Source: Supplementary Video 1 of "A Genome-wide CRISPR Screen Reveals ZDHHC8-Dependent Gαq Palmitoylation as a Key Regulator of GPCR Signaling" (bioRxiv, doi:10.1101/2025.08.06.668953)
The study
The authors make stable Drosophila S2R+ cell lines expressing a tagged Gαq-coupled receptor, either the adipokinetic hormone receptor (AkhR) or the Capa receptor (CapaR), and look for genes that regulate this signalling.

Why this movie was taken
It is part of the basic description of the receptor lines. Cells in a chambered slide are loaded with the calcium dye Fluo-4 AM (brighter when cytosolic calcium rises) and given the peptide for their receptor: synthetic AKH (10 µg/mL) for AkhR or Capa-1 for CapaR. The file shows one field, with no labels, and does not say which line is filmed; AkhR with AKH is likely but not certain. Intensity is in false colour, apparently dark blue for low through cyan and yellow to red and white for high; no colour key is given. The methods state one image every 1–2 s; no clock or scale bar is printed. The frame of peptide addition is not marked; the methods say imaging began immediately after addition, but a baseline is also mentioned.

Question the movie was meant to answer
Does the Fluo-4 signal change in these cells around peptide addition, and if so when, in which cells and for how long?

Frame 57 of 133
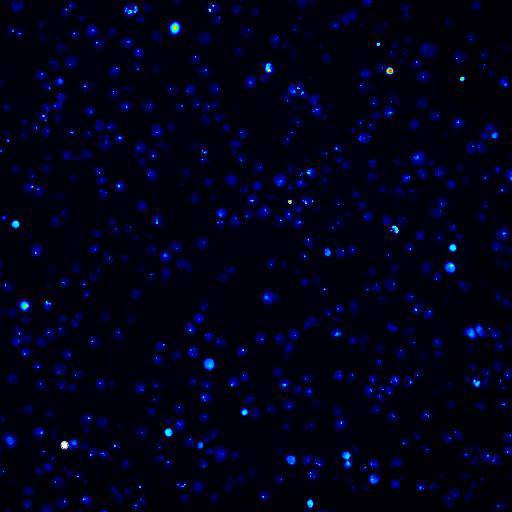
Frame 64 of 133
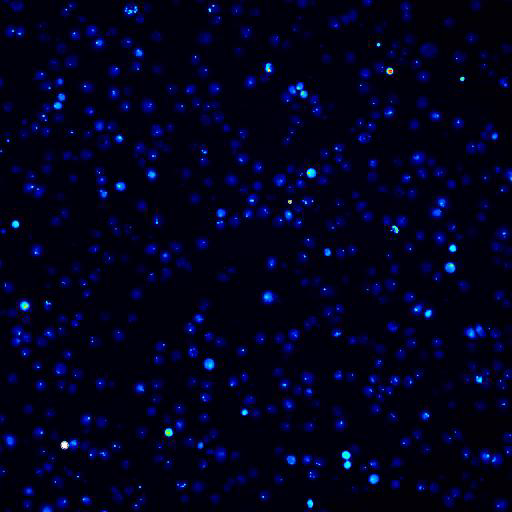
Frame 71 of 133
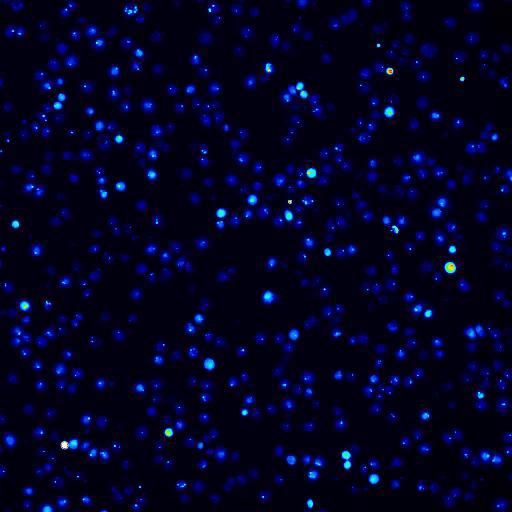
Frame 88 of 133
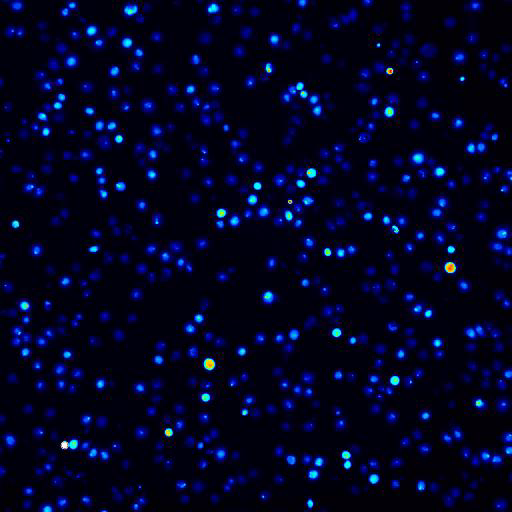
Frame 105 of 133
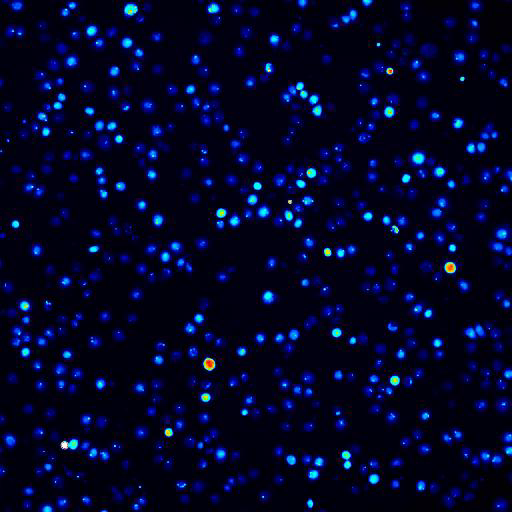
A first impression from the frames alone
Calcium climbs to a flat plateau with no early release peak, oscillation or general recovery. Seen: responders rise and then hold to the last frame; the large lower-half cell climbs from about frame 76 to 99 and then stays near the top of the scale. Established: IP3-driven store release alone usually gives a transient, and a maintained plateau usually needs calcium entry. Inference: the store-release phase may be small or slow here, with Orai entry dominating from the start, or SERCA and plasma-membrane clearance may be weak. Dye saturation or buffering by Fluo-4 could also hide a peak. A receptor response that shows no desensitisation within the recording matters for a screening line, because the plateau would report entry genes more than release genes.

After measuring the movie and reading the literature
Hormone-stimulated fly cells hold calcium high, without recovery
In one field of fly cells given a peptide hormone, 387 of 475 measured bright spots brightened, each at its own moment, and almost all stayed bright to the end with no large early peak; the paper's own graphs already show this plateau, and the movie cannot tell what sustains it.

When AKH reaches this field of AkhR-expressing fly cells, most brighten and stay bright. The reader's description is right, but the paper already plots it. What sustains the plateau is untested: there is no calcium-free, knockdown or washout arm.

I inverted the false colour to a monotonic, uncalibrated scale. Of 475 bright spots, some of them debris, 387 responded. Each turned on at its own time: median half-rise frame 68, mostly 58 to 93, after an addition the paper marks near frame 53. They did not come down: only 2 of 342 earlier responders lost more than 15% of their rise over the last 25 frames. Aligned on their own half-rise, cells show a quick climb and slow upward creep with no overshoot, even in the 97 fastest. So 'flat' is approximate for single cells.

Some measurements pointed the other way. Eleven of 362 cells exceeded their plateau by more than 15%; replots show mostly flicker or a floating object. My first spot list could have missed cells that only flashed, so I re-picked spots by their maximum after addition. Three of 393 responders then fell below half their peak, all on the path of one floating object. Other colour spacings changed the responder count (271 to 441 of 480) and left 4 to 6 such spots, one unexamined, but kept the median end level at 97% of peak.

Planted peaks as large as the plateau rise were always detected, half-size ones in about 60% of cells; peaks of 20-30% mostly escape. A modest release phase is not excluded, and oscillation had no matched test.

The best explanation is sustained Gαq drive with calcium entry. This rests on calcium-containing buffer, loss of the response without Gαq, and earlier CapaR work in S2 cells, the nearest paper, where the later phase vanished without external calcium. That work also saw a fast early peak, which counts against a simple match. Fluo-4 buffering, 1-2 s sampling or gradual peptide arrival could hide one.

Fig 1B shows the same field, Fig 1C the same mean trace with no peak, Fig 3D a second plateau, and the text says 'rapid and sustained'. Single-cell traces and the missing peak are not discussed. The worry that the screen would favour entry genes is not supported by its labelled top hits.

The result is real and ordinary. All that is added is single-cell evidence, in one field, that the mean hides no large unsynchronised transients.

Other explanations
1. Dye flattening: Fluo-4 (10 µM AM) buffers or partly saturates, hiding a peak. For: known dye property; inverted-colour folds median 3.0, 95% 4.7 (uncalibrated), near an assumed 4-5 fold ceiling. Against: paper's own rise is about 2-fold (background not stated as removed), and many cells creep up late. About 45% that it contributes.
2. Slow or uneven peptide arrival blurs release. For: onsets spread over 50 frames; weak spatial structure (neighbour rank correlation 0.17, shuffled limit 0.11). Against: cell-by-cell alignment and the 97 fastest cells show no peak. About 25%.
3. Weak clearance or a non-desensitising overexpressed receptor. Untested; about 30%.
4. Membrane damage or addition artefact. Against: needs Gαq, no drift at onset. About 5%.
5. Display clipping: rejected, 0 of 387.
Contributions 1-3 can overlap.

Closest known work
Nearest: PMC3256212 (opened), CapaR in S2 cells with capa-1. Same: Gq-type peptide receptor in S2-lineage cells and a later calcium phase (shown there to need external calcium). Differs: CapaR not AkhR, aequorin population traces, a distinct early peak, desensitisation after 15 min.
PMC11696257 (opened passages): AKH drives Gαq-dependent calcium waves in fly fat body; SERCA knockdown gives sustained high calcium. Differs: tissue waves, not a held plateau in isolated cells.
PMC6502815 (opened passages): Stim loss in fly fat impairs the AKH response; no comparable trace read.
PMC5855764 (abstract only): insect AKH receptor ligand specificity.
Left as new beyond the source paper: only the single-cell check that the plotted mean does not hide large unsynchronised transients.

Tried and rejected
Drift (none); clipping (0 of 387); frame-22 jump (outside baseline); spot-selection bias against transients (re-picked spots: 3 of 393, all one floating object); assumed colour spacing (end/peak median 0.97 under all); colour map itself (blue and green channels rise and hold); averaging hiding peaks (cell-by-cell alignment and 97 fastest cells); planted peaks as positive control. Not done: planted oscillation, calibration to raw intensity.

